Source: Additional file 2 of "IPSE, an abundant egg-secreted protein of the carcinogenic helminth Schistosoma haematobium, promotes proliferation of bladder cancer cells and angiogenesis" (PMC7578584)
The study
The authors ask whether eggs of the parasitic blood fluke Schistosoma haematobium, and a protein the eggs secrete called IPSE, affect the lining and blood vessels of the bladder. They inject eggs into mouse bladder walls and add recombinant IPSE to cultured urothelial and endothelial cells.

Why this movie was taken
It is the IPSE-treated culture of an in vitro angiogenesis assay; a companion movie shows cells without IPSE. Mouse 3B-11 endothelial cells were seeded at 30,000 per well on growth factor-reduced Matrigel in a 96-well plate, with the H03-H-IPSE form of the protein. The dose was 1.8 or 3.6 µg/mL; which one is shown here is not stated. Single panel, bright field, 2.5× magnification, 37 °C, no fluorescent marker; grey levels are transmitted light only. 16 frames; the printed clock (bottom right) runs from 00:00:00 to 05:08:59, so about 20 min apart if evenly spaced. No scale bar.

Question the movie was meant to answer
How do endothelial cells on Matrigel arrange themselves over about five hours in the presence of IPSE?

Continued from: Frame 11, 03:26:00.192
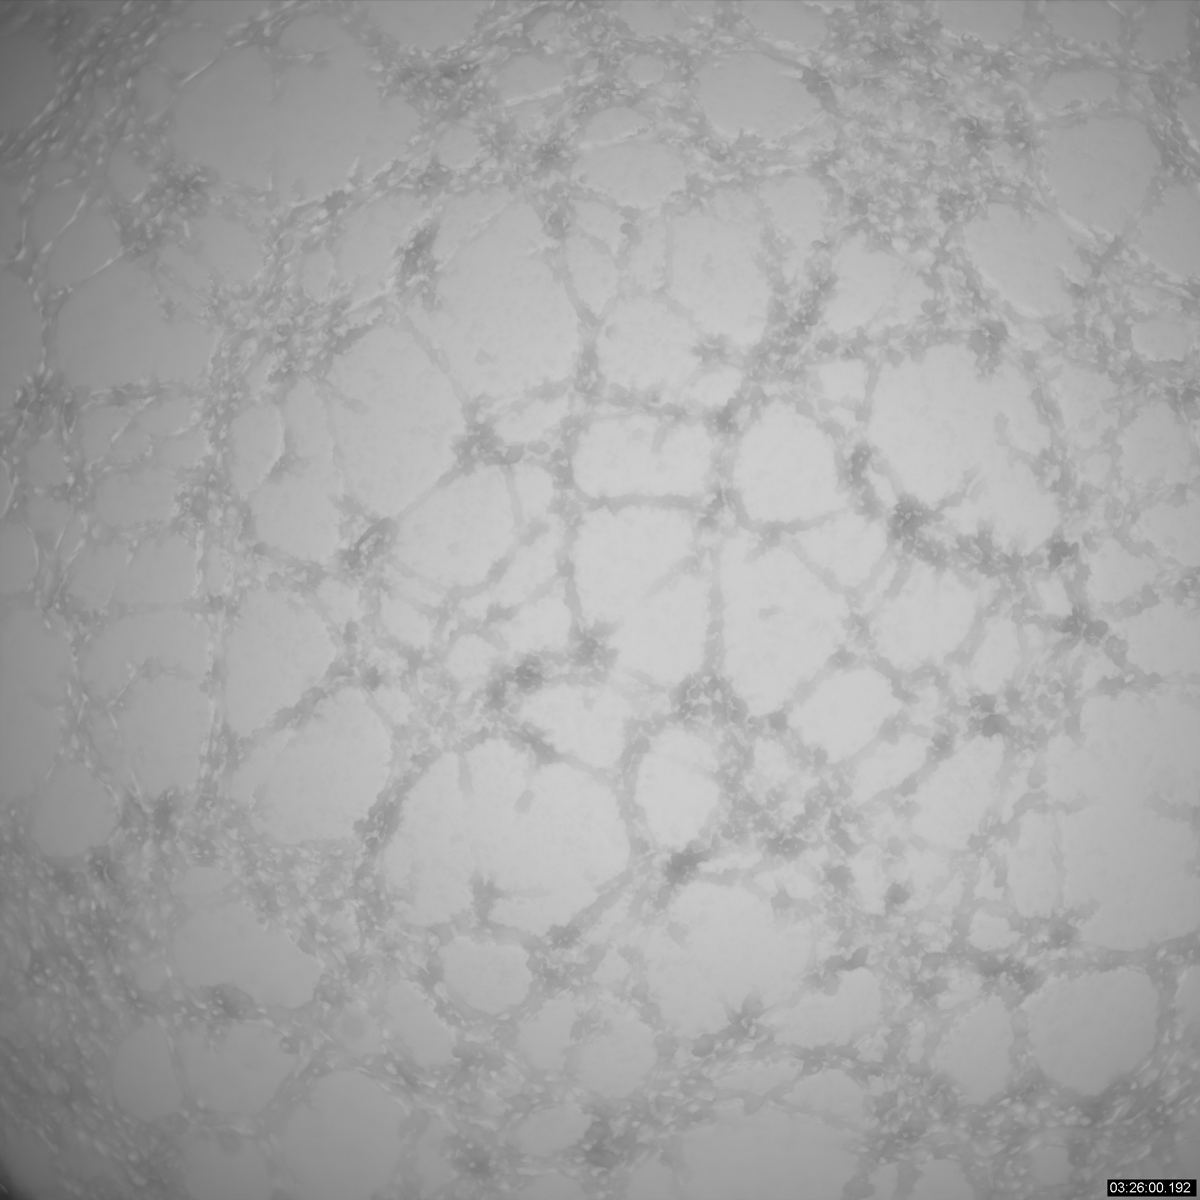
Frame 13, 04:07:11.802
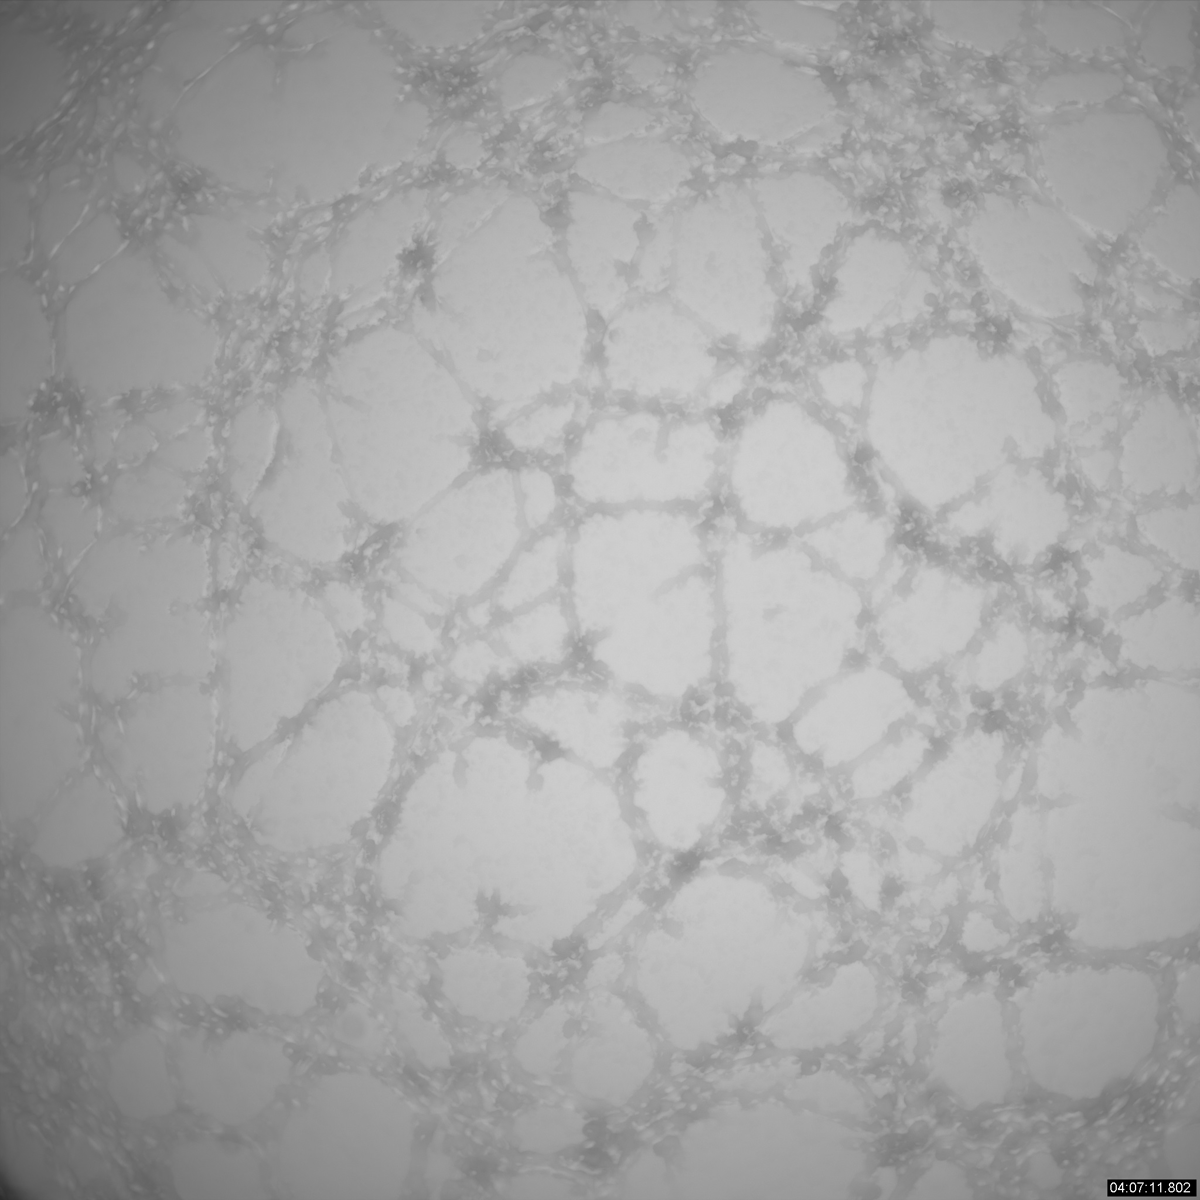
The endothelial network is now mostly reshaping the meshes it has rather than losing more of them. The main cords and nodes near the centre hold their places through 4 h 07 min, and few links break outright. Below and to the right of centre, loosely packed cells draw into a more compact, curved cord, and the two small meshes beside it gain clearer outlines with only a narrow strand between them. The large round mesh below centre widens slightly as its border tightens, and the gel inside the meshes still stretches outward, though less than before. So contraction probably continues, but against cords stable enough to carry it.

Remodelling also runs the other way. To the right of centre, the border that had opened beside the dense clump still has an empty gap between two tips at 3 h 47 min, but by 4 h 07 min a thin strand spans it. Cells at the tips have probably re-extended and reconnected, so a lost link can be rebuilt.

The stub and the tethered clump on the upper border of the large lower mesh are shorter but still there, so retraction into cords takes an hour or more. Crowded outer areas still lag.

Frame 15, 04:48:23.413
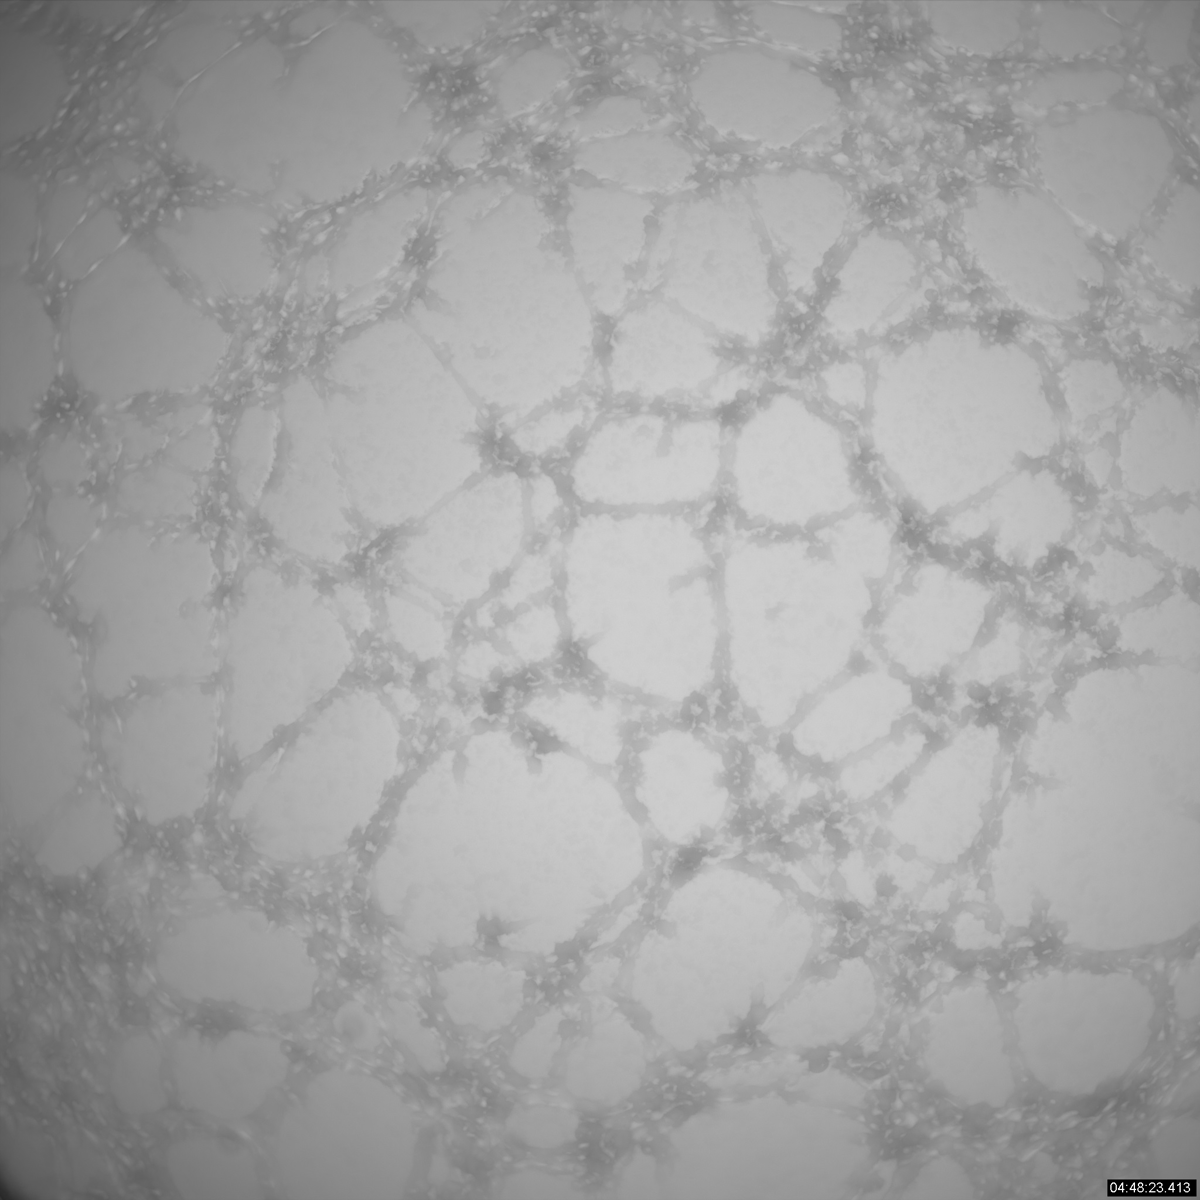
The endothelial network is coarsening again, so the relative stability in my last note was a pause rather than an end state. Right of centre, a diagonal cord separates a small triangular mesh from a larger one. It thins by 4 h 28 min and is broken by 4 h 48 min, leaving a stub on the horizontal cord above and one larger space. Toward the right side, a faint strand is lost from the largest mesh, while cells along its near border gather into a more defined cord. Left of centre, another fine strand has faded, though focus could hide one this thin.

Cells between these spaces pack into two denser clumps, so contraction probably still pulls cells into nodes and strains weak spans until they fail. The strand that seemed to re-form beside the dense clump persists, supporting a real link. Thick central cords still hold, so the network is simplifying without collapsing.

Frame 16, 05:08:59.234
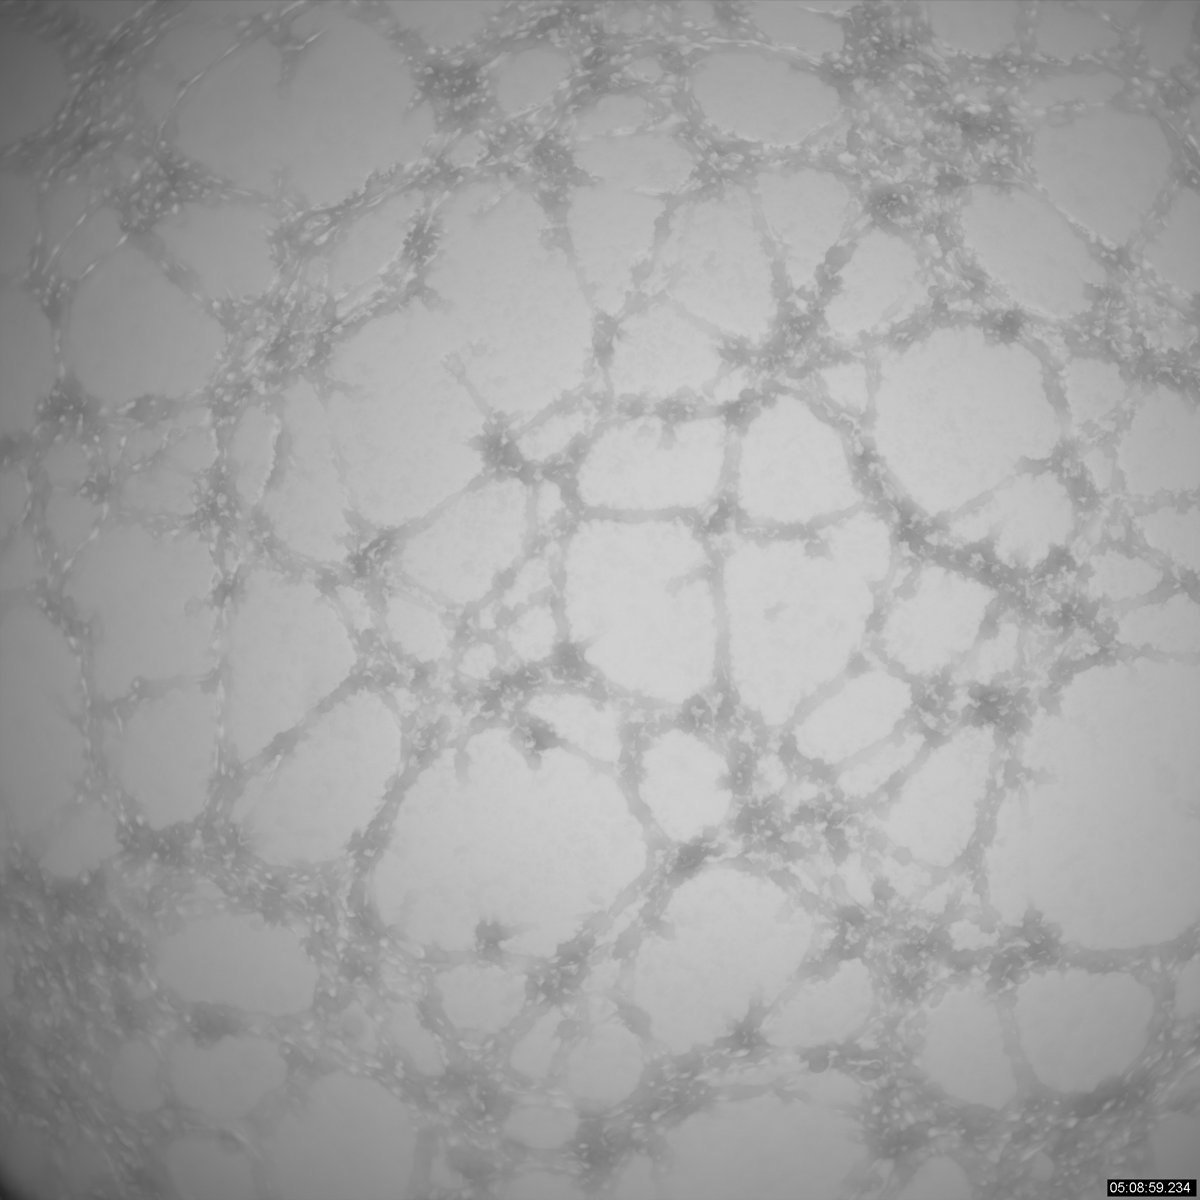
The endothelial network ends the movie still losing weak spans. The clearest failure is up and left of centre, where a long thin strand ran diagonally from a dense node to the cord above it. At 4 h 48 min it still divided two large meshes. By 5 h 09 min it has parted near its upper end, leaving a frayed stub on the node and one much larger space. The node itself looks denser, so contraction there probably helped overload the strand. The stub still covers more than half of the old span, so its cells have only begun to retract.

Elsewhere little changes. The thick central cords and branch points keep their places, the re-formed link beside the dense clump holds, and old stubs persist. A small dark speck inside a central mesh has kept its shape since the first frame while the gel carried it several cell widths, so it is probably debris on or in the gel rather than stranded cells.

The gel inside the meshes is still stretching toward the cords, but at about half its earlier peak rate, so pulling has eased without stopping. Over five hours with IPSE, these cells assembled a connected network within about 80 minutes, then tightened and coarsened it without collapse. No lumens are resolved.

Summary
Mouse 3B-11 endothelial cells turned a scattered population into a connected network, then simplified it. In other work, such cells grip Matrigel through integrins, pull with actomyosin and join through cadherins; none of these molecules is visible here. At 0 h the cells were mostly round singles, pairs and small clumps. By 41 min they had gathered into short, branching cords, and by 1 h 22 min cords enclosed many cell-free spaces. Until about 2 h they mainly condensed: loose rows became compact cords and groups packed into nodes.

From about 2 h 24 min, thin spans failed and neighbouring meshes merged. Losses were widespread by 3 h 26 min, eased around 4 h 07 min, when one lost link was rebuilt, then resumed through 5 h 09 min. Thick central cords held, so the network coarsened without collapsing. The movie does show mechanical pull: fine gel texture inside the meshes moves outward toward the cords, fastest around 2 to 3.5 h and about half as fast at the end. Contraction therefore probably drove both the packing and the breaks. Assembly was too fast to depend much on proliferation.

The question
With IPSE present, the endothelial cells arrange themselves into a multicellular, polygonal network of cords and nodes, which then loses weak links and gains larger meshes. The movie answers this descriptive question clearly for the central region: 0 h shows scattered cells, 1 h 22 min connection, 2 h 24 min the first clear loss, and 4 h 07 min to 5 h 09 min the coarser network. It answers only partly for the crowded, poorly focused outer areas.

The untreated companion movie shows that IPSE is not needed: those cells also form cords and meshes, and their gel is also pulled outward toward the cords. At 1 h 22 min they are visibly less connected, and at the end their cords are broader and looser. Open gel then covers about 29% of the central field, against 36% with IPSE; the exact values depend on the cut-off, but the order does not. This agrees with faster or fuller condensation with IPSE. It is one well each, with different field positions, focus and possibly seeding, so it cannot establish an effect; replicate wells with measured mesh number and cord length would. No lumens are resolved, so these are cords rather than demonstrated tubes.

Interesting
1. Some early cell rows persist as cords, and several later meshes keep their positions. Chance contacts at seeding may template the network. Confidence is moderate, because individual cells cannot be followed. Sparse nuclear labelling with tracking, or seeding in printed patterns, would test it.

2. Thin spans break while thick cords hold, their stubs can persist for an hour or more, and the bare gel stretches throughout. Spans may fail under load, with adhesion to gel slowing retraction; weak junctions or local cell death are alternatives. Confidence is high for selective loss and for gel stretching, low to moderate for load as the cause of breaks. Beads in the gel, laser cutting, blebbistatin, and junction and death reporters would separate these.

3. Crowded outer areas keep broad, loose cell bands while the centre forms cleaner cords. High cell density or thicker, curved gel near the wall may slow condensation. Confidence is low to moderate, since focus is poorer there. Varying seeding density on flat gels, with z-stacks, would test it.

